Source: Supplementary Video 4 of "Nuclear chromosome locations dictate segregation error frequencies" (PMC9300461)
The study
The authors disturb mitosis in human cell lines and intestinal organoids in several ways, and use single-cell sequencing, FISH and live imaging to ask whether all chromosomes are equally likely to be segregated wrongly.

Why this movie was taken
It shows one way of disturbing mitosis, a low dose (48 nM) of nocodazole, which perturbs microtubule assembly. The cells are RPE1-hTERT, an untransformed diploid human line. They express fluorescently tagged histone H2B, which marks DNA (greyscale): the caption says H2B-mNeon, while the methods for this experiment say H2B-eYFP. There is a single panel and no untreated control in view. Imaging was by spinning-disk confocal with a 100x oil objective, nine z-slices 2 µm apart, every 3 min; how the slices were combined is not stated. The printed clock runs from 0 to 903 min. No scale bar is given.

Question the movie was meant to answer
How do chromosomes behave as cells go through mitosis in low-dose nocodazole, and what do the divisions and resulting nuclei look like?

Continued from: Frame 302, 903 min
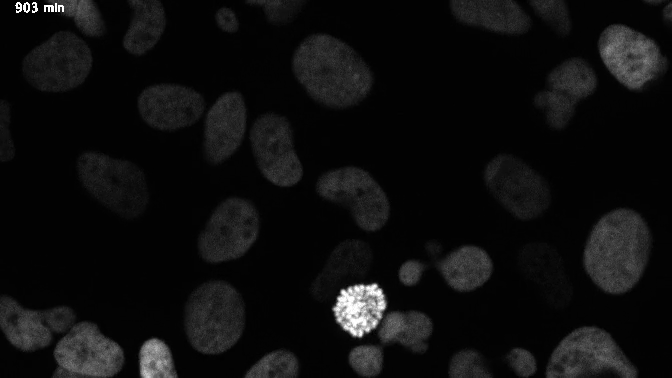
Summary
Spindle microtubules must biorient every chromosome before the spindle checkpoint permits anaphase. Here nocodazole probably slows that search without abolishing the spindle. From 0 min, RPE1 cells condensed chromosomes and entered mitosis, but most aligned them slowly, leaving a few beside the plate. One cell divided by 30 min. Another kept stragglers until about 111 min and divided by 129 min. Cells whose entry was seen took about 155 to 250 min (anaphase at 276, 360, about 471 and 534 min), against about 40 min in the study's single vehicle-treated cell. A cell at the right edge recovered its stragglers by 618 min and divided at 627 min. The brightest cell lost its envelope by about 180 min and was still arrested at 903 min, probably through continued checkpoint signalling. Several daughters formed lobed or waisted nuclei; some later smoothed, while others became more distorted. Few new mitoses appeared late, for unknown reasons.

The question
Largely answered for behaviour, not for identity. Most chromosomes reach a plate, but small groups lie to one or both sides, probably near the poles (90 and 330 min). Many rejoin over tens of minutes, others persist, and arrest lasts up to at least 12 hours. In five anaphases chromatin trails between the sisters (33, 129, 189, 276 and 627 min). In a sixth, small pieces stay outside both masses (471 to 486 min), and one division gives three masses (360 to 366 min). Three look clean (249, 366 and 537 min). Trailing pieces in the first division probably became a micronucleus (by 108 min), as did those left out of the sixth. Nuclei range from smooth to lobed. H2B cannot identify chromosomes or count them, so neither missegregation rate nor bias can be judged, and one control cell is a thin comparison.

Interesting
First, cells that finally align everything still leave chromatin behind: the near-right and right-edge plates looked complete, yet pieces trailed at 129 and 627 min. Merotelic attachments, which the checkpoint misses, are the likeliest cause. Low-dose nocodazole slows spindle microtubule turnover in U2OS cells [PMC8657032], which might hinder their correction. I am confident of the trailing chromatin, unsure of its cause. Kinetochore and microtubule markers with faster imaging would test it.

Second, one cell stayed arrested about 720 min while neighbours exited. It could have extra chromosomes, a stronger checkpoint or irreversible spindle damage. The difference is clear; the cause is a guess. Chromosome counts, Mad1 and cyclin B reporters, and Mps1 inhibition could separate these.

Third, one three-lobed nucleus came from the 276 min division, whose sisters were joined by strands, and was drawn out until its lobes hung on faint bridges (903 min). Uneven chromosome delivery followed by pulling is plausible, with low to moderate confidence; clean anaphases also gave lobed nuclei, as at 537 min. Lamin and DNA-damage reporters, with myosin inhibition, could test whether force stretches or ruptures them.

